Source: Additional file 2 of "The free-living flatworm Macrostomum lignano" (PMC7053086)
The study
The review introduces M. lignano, a small transparent marine flatworm, as a laboratory animal for work on stem cells, regeneration, ageing, genome evolution, bio-adhesion and sexual reproduction. It is a simultaneous hermaphrodite that does not self-fertilise and reproduces only sexually.

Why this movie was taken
It illustrates the mating behaviour of the species. Two individuals are followed in a single view; other worms may enter the field. No fluorescent marker, treatment or worm line is stated, and the colours are not explained; the worms appear bright on a dark background. Adults are 1–2 mm long and about 0.3 mm wide. The paper describes a head with paired eyes, a rod-shaped gut, paired testes in front of paired ovaries, female and male genital openings, and a tail plate containing the copulatory organ. There is no scale bar or printed clock; the frame interval and whether playback is in real time are not stated (277 frames).

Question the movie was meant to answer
How do two worms position themselves and move relative to each other when they mate, and what does each do afterwards?

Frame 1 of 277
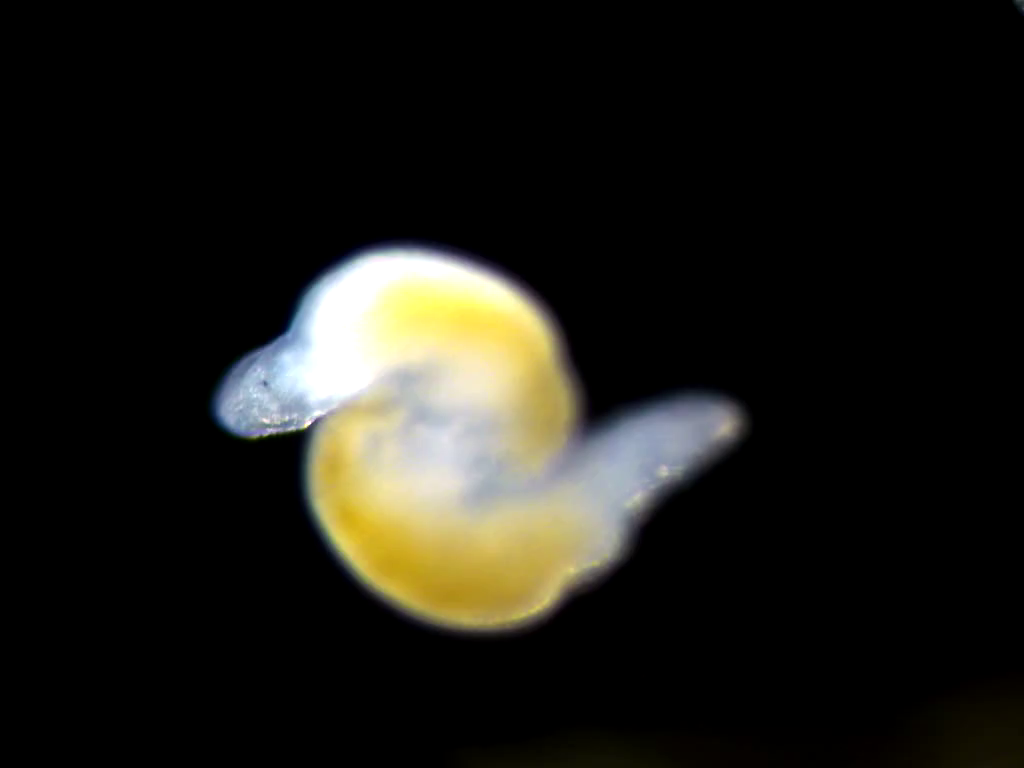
Two *Macrostomum lignano* are already coupled as the movie opens, coiled into a disc of two interlocking hooks. Each worm bends its trunk around the other's tail, and the tail regions meet in the pale centre. The transparent heads project freely from opposite sides, one showing a small dark spot that is probably an eye. The dense trunks probably owe their opacity to the gut and its algal food, with gonads and developing eggs perhaps adding to it.

Each adult carries testes, ovaries, a female opening and, in the tail plate, a copulatory stylet. Body-wall muscles bend the animal, epidermal cilia drive gliding, and adhesive organs on the underside of the tail plate can grip surfaces. From other work, mating is reciprocal: the tail plates touch each other ventrally, facing in opposite directions, while each worm's front underside lies against its partner's rear back [PMC11948766]. Each inserts its stylet into the partner's female antrum, so both can donate and receive sperm at once. The near-symmetrical coil fits that arrangement, but stylet insertion and sperm transfer cannot be resolved here.

The movie tests how this posture is held and released, and what each partner then does. In other studies, worms often double over after mating and place the pharynx over their own female opening, the "suck" behaviour, possibly removing ejaculate components [PMC11948766].

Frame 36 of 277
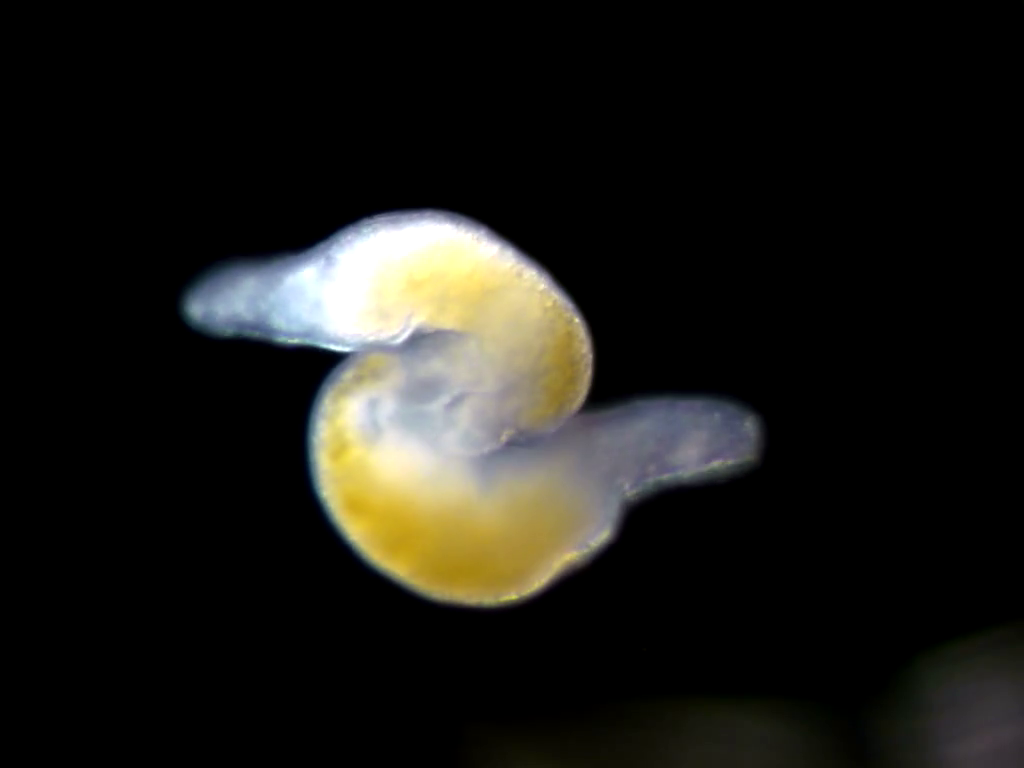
The pair stays coupled while both heads keep moving, so the mating grip is held at the tail end and leaves the front of each worm free. The tail regions remain together at the centre and the lower worm's trunk keeps almost the same curve. The upper worm, by contrast, stretches its short, blunt head into a longer, narrower one, lifts it away from its partner's flank, then lowers it partway again. Its partner's head swings down early in the interval and then holds roughly steady.

Body-wall muscle probably works regionally here: sustained longitudinal contraction along the inner side of each trunk would keep the hook bent, while circular fibres squeeze and lengthen the head. The upper worm's arch opens slightly at its front, but this is not release, because the tails do not separate. The folds now clearer between the trunks are probably the apposed tail plates, revealed largely by a focus change; stylets still cannot be identified.

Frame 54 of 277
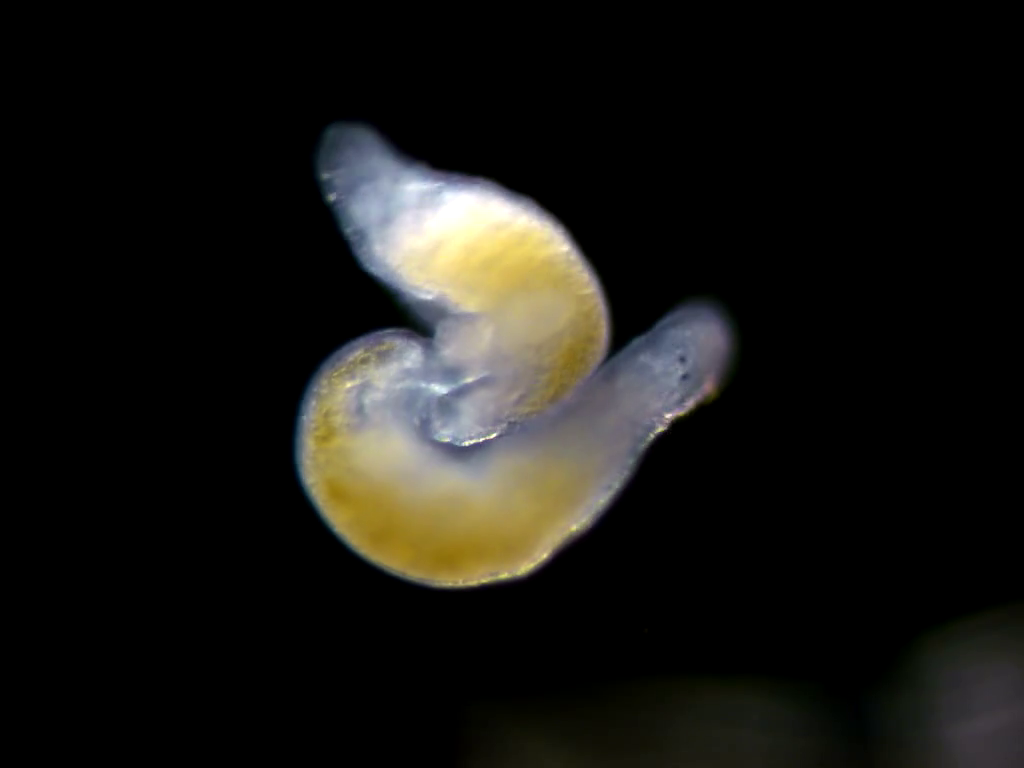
The pair is loosening at the front while still joined at the tails, perhaps the start of release. The upper worm peels its anterior trunk off its partner's tail, opening a gap between them. It first holds its head extended, then shortens it and swings it sharply away late in the interval. The lower worm keeps its hook bent and sweeps its head up, back and partly up again, so the opening is mainly the upper worm's doing.

The upper worm has probably relaxed the longitudinal muscle along the inside of its bend and contracted the opposite side. Its tail plate stays cupped in the lower worm's hook, so sperm transfer could still be under way, although no stylet is identifiable. An alternative is a brief change of posture within the same mating.

Two dark spots on the lower worm's head now support the earlier eye identification. The pale rounded body in the upper worm's rear trunk is possibly a developing egg.

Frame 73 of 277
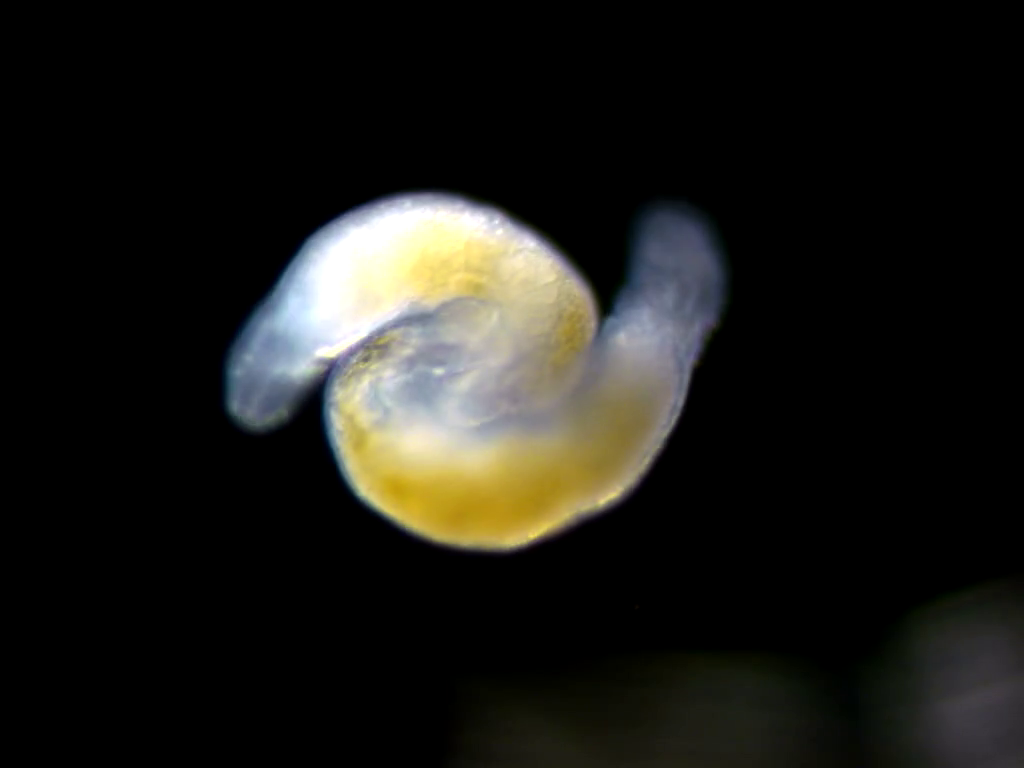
The pair tightens its coil again, so the loosening at frame 54 was a change of posture within the same mating rather than the start of release. The tails stay together throughout. The upper worm first stretches and curls its head, lifts it once more, then quickly bends its whole anterior trunk down over its partner's tail late in the interval, closing the gap between them. The lower worm's head swings outward and down, then sweeps sharply up as the coil closes, increasing the bend of its own front trunk.

Both worms have probably renewed longitudinal contraction along the inside of their bends. That could press each tail plate more firmly against the partner's ventral side and help keep the genital contact aligned. The late, nearly simultaneous tightening hints that they respond to each other's touch or pull, though independent movements could coincide. The upper worm's tail margin is now harder to see between the closing trunks, partly through focus, and sperm transfer remains unresolved.

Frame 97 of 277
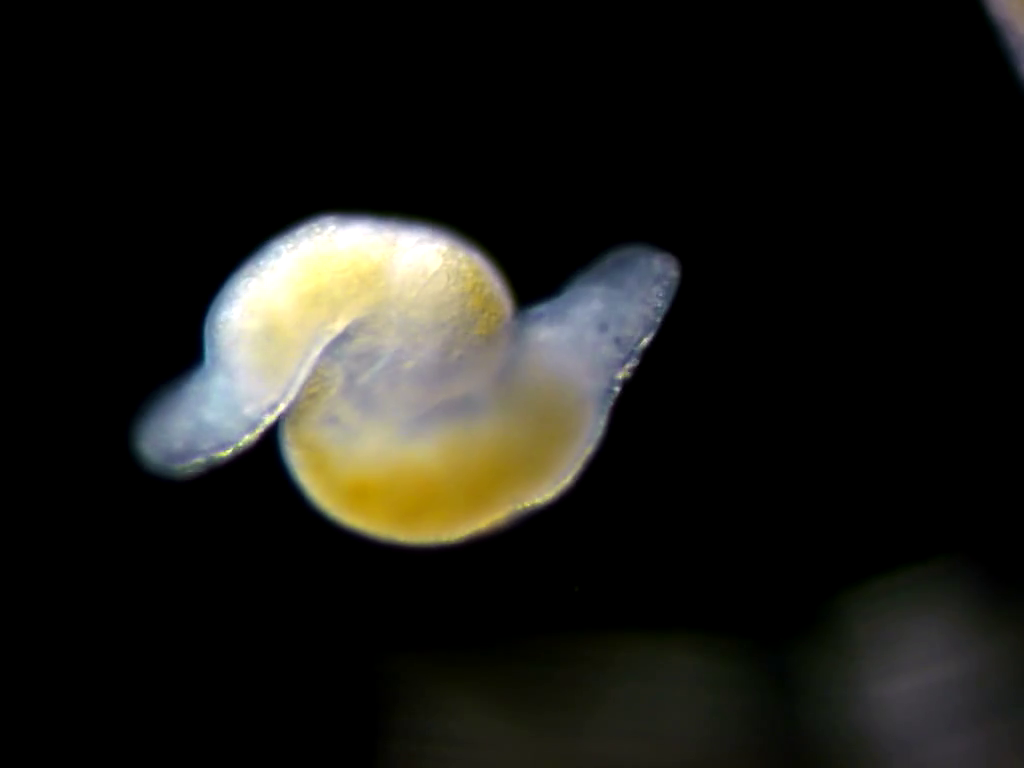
The pair holds its tightened coil, and now most of the movement is in the heads, which suggests the mating clasp can be sustained while the front of each worm moves freely. The upper worm first lengthens its head and wraps it down along the outside of its partner's tail bend. It then shortens it and swings it outward late in the interval. This time the bend is at the neck: its trunk stays pressed against the partner, unlike the loosening at frame 54. The lower worm swings its extended head outward, then back up as it becomes shorter and broader.

Both heads reverse at about the same time, which fits mutual touch sensing but could be coincidence. Probably dorsal longitudinal muscle in the neck bends the upper head out while ventral muscle farther back keeps the hook closed. The lower worm's paired eyes reappear, probably through rolling or focus. The pale rounded body persists in the upper worm's rear trunk, consistent with a developing egg. Sperm transfer remains unresolved.

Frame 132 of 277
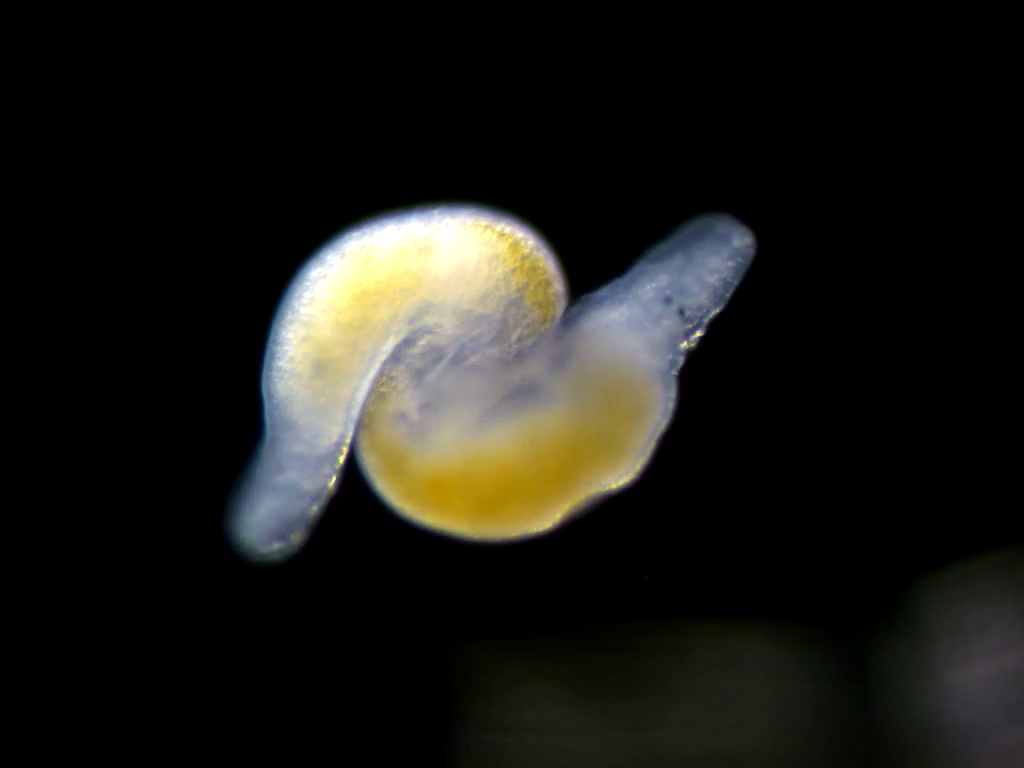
The pair goes through another loosening and re-tightening without letting go, and this time the lower worm does the opening. It first stretches its head and straightens its front trunk, drawing away from the upper worm's tail so that the tail's rounded margin stands clear, then soon narrows the gap. Meanwhile the upper worm hardly moves. The lower worm next bends sharply at the neck, swinging its head outward and down, and finally brings it back up, long and narrow with both eyes visible. Late in the interval the upper worm wraps its head and front trunk farther down around its partner's tail.

This second late, paired tightening strengthens the case for mutual touch sensing, though coincidence remains possible. Either partner can evidently relax its front without ending the clasp, so the hold probably depends on the bent rear trunks and apposed tails, perhaps aided by tail-plate adhesion or inserted stylets. Neither stylets nor sperm transfer can be made out.

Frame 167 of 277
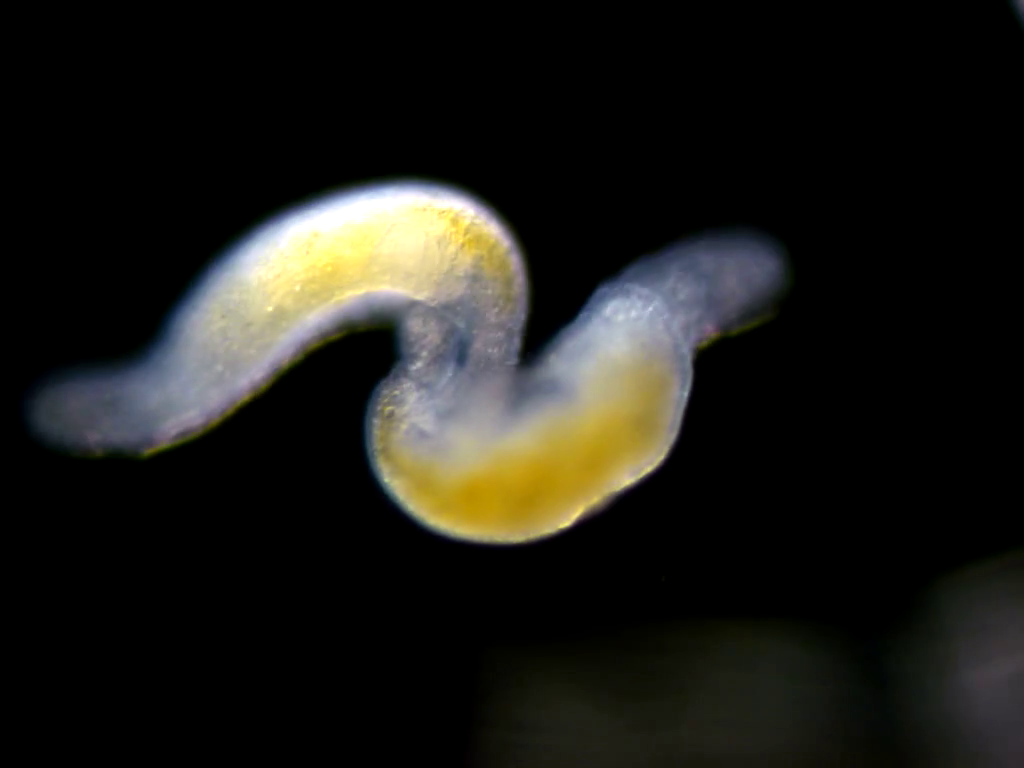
The upper worm is now unwrapping from its partner, and the clasp narrows to the tails alone. This is the widest opening so far and may be the start of release. The worm lifts its head and front trunk off the lower worm's tail, gradually at first, then quickly late in the interval as its trunk straightens and a broad gap opens. The lower worm stays hooked and mainly swings its head, so the upper worm again does the opening.

The two tails remain joined as a pale, drawn-out bridge. They lie side by side with a narrow slit between them: the lower worm's tail reaches up to the upper worm's underside, while the upper worm's runs down into its partner's hook. That supports reciprocal placement. The upper worm has probably relaxed its ventral longitudinal muscle and is pulling against the remaining hold, whether tail-plate adhesion, an inserted stylet, or the partner's grip. Another re-tightening remains possible, and sperm transfer is still unresolved.

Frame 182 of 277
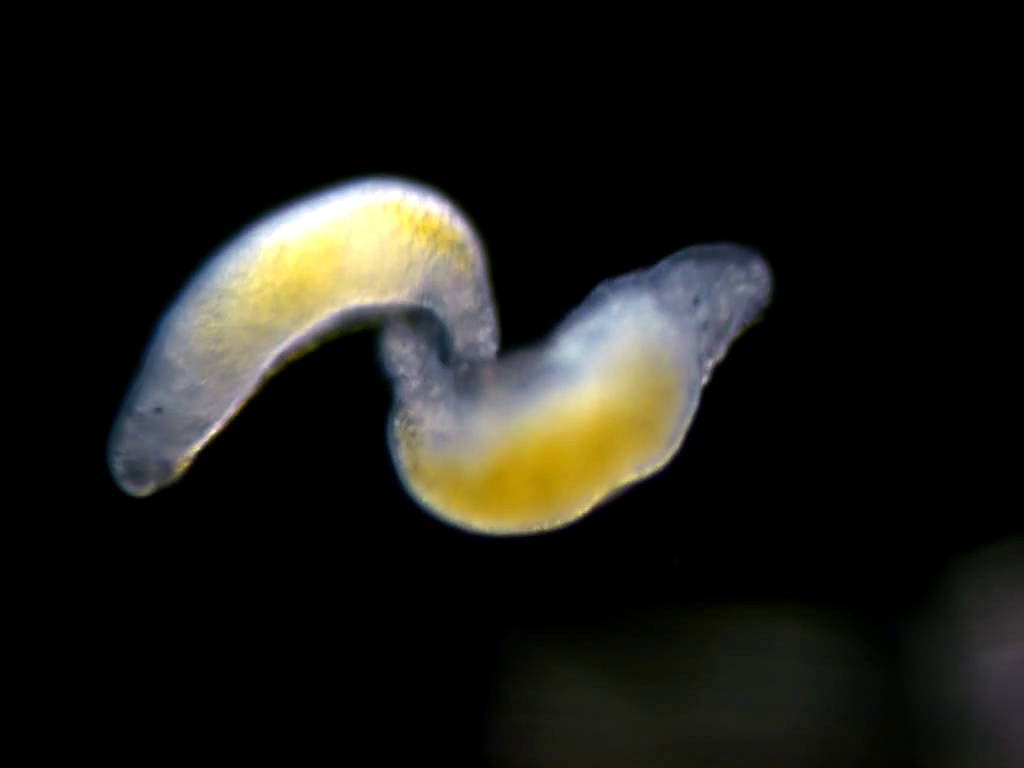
The tail clasp survives the upper worm's pull, so the wide opening has not yet become release. Early on, the upper worm stretches its head and front trunk still farther from its partner, until its head tip passes out of view, and the slit between the tails widens slightly while both ends stay attached. Its visible trunk holds this extended pose for a while. Late in the interval it quickly shortens, bringing its head back into view, and bends its front trunk back down, with an eye spot in focus. The rear trunk keeps its arch throughout.

The lower worm barely shifts its hook. It lengthens its head outward, raises it, then swings it outward again as it broadens.

Circular muscle probably drives the upper worm's stretch, and longitudinal muscle, stronger on the ventral side, the late recoil. Because the tails hold under this strain, attachment at the tail itself seems likely, by adhesive organs, inserted stylets or muscular gripping, without help from the front trunks. The recoil could begin another re-wrapping or simply be a pause before separation.

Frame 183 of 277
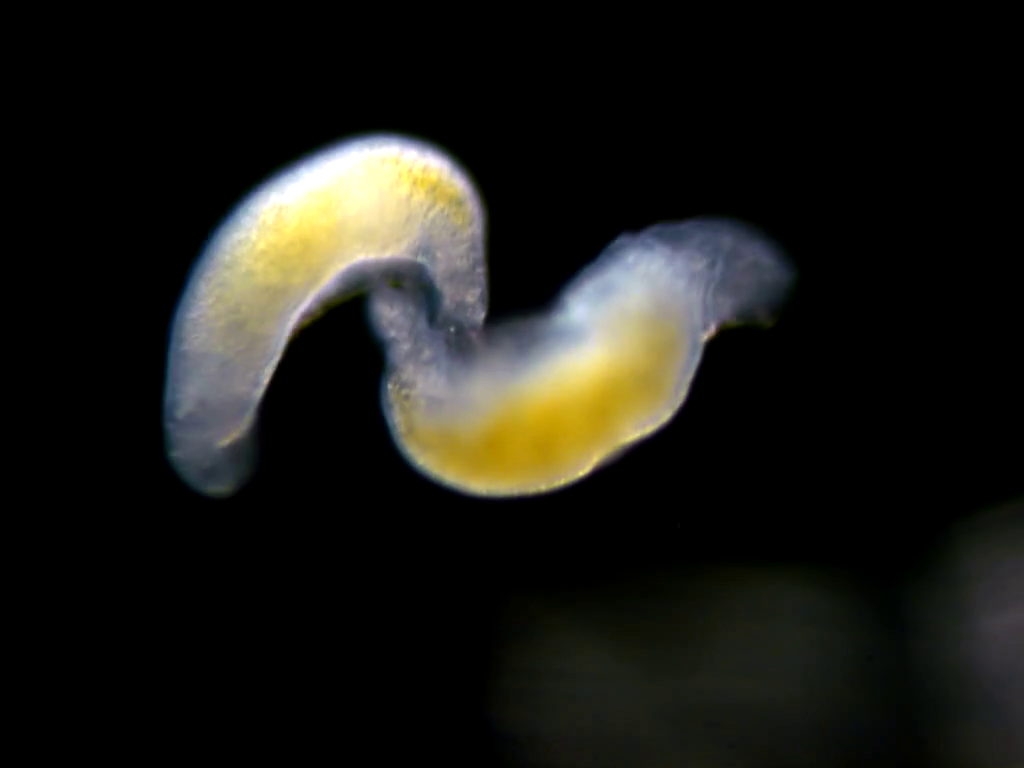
The upper worm continues its recoil, which now looks more like the start of re-wrapping than a pause before separation. Within this single frame step it curls its head and front trunk inward, turning a long, open arch into a deeper hook, while the tail bridge and the slit between the two tails stay almost unchanged. The lower worm keeps its trunk hooked but bends its head outward and down, with a sharper crease on the outer side of the neck.

The upper worm has probably contracted its ventral longitudinal muscle, whereas the lower worm has contracted the dorsal side, at the neck only. So the two heads bend in opposite senses relative to each worm's own body, and the near-simultaneous movement need not be a coordinated response. The upper worm has not yet regained contact with its partner's flank, so release remains possible. The shared upward shift of the pair is mostly movement of the view.

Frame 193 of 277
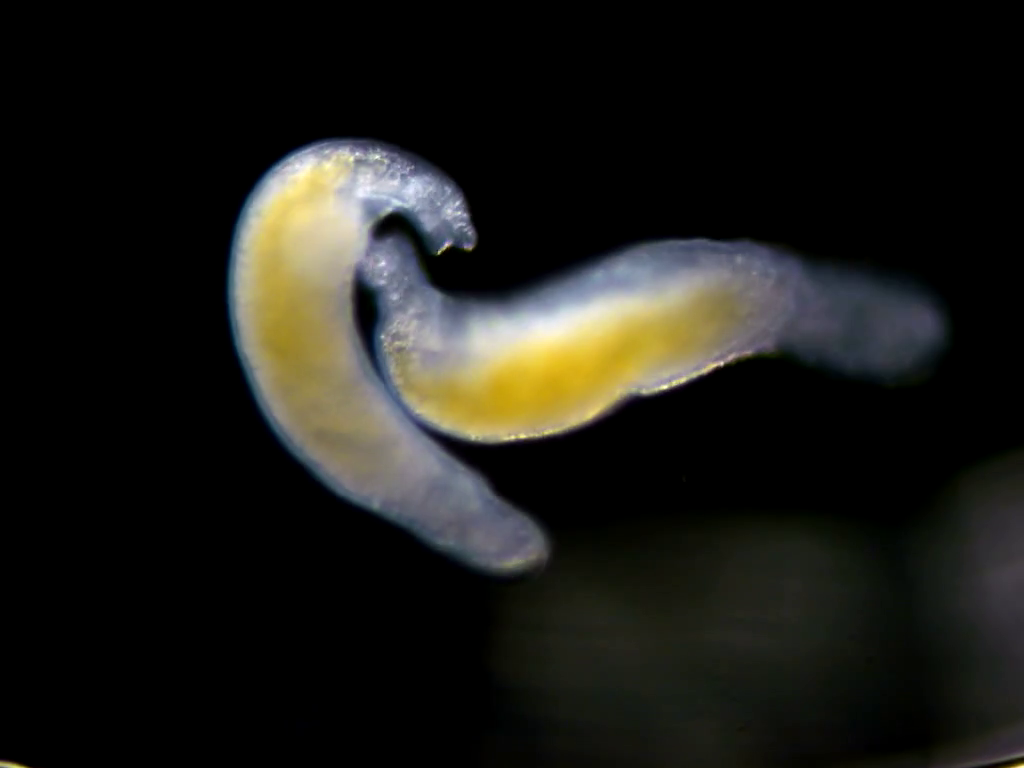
The clasp is now breaking on one side: the upper worm's tail plate comes free while the lower worm's tail stays against its partner. The upper worm first curls its head and front trunk around the outside of its partner's tail bend, while the lower worm straightens its front trunk away from the join. About midway the upper worm's tail tip lifts off the lower worm's belly and then swings clear, showing a notched free edge. It then lengthens its head, as the lower worm extends its own still farther.

The re-wrapping predicted at frame 183 did occur, but release came with it. The tail had held during the earlier stretch, so the upper worm probably let go actively, by detaching its adhesive organs or withdrawing its stylet, although leverage from the curl and from the partner's straightening may have helped. The lower worm's tail tip still meets the upper worm's ventral side beside the pale, probably egg-containing region, near where the female opening is expected. The two attachments can therefore end separately, but whether sperm still passes that way cannot be seen.

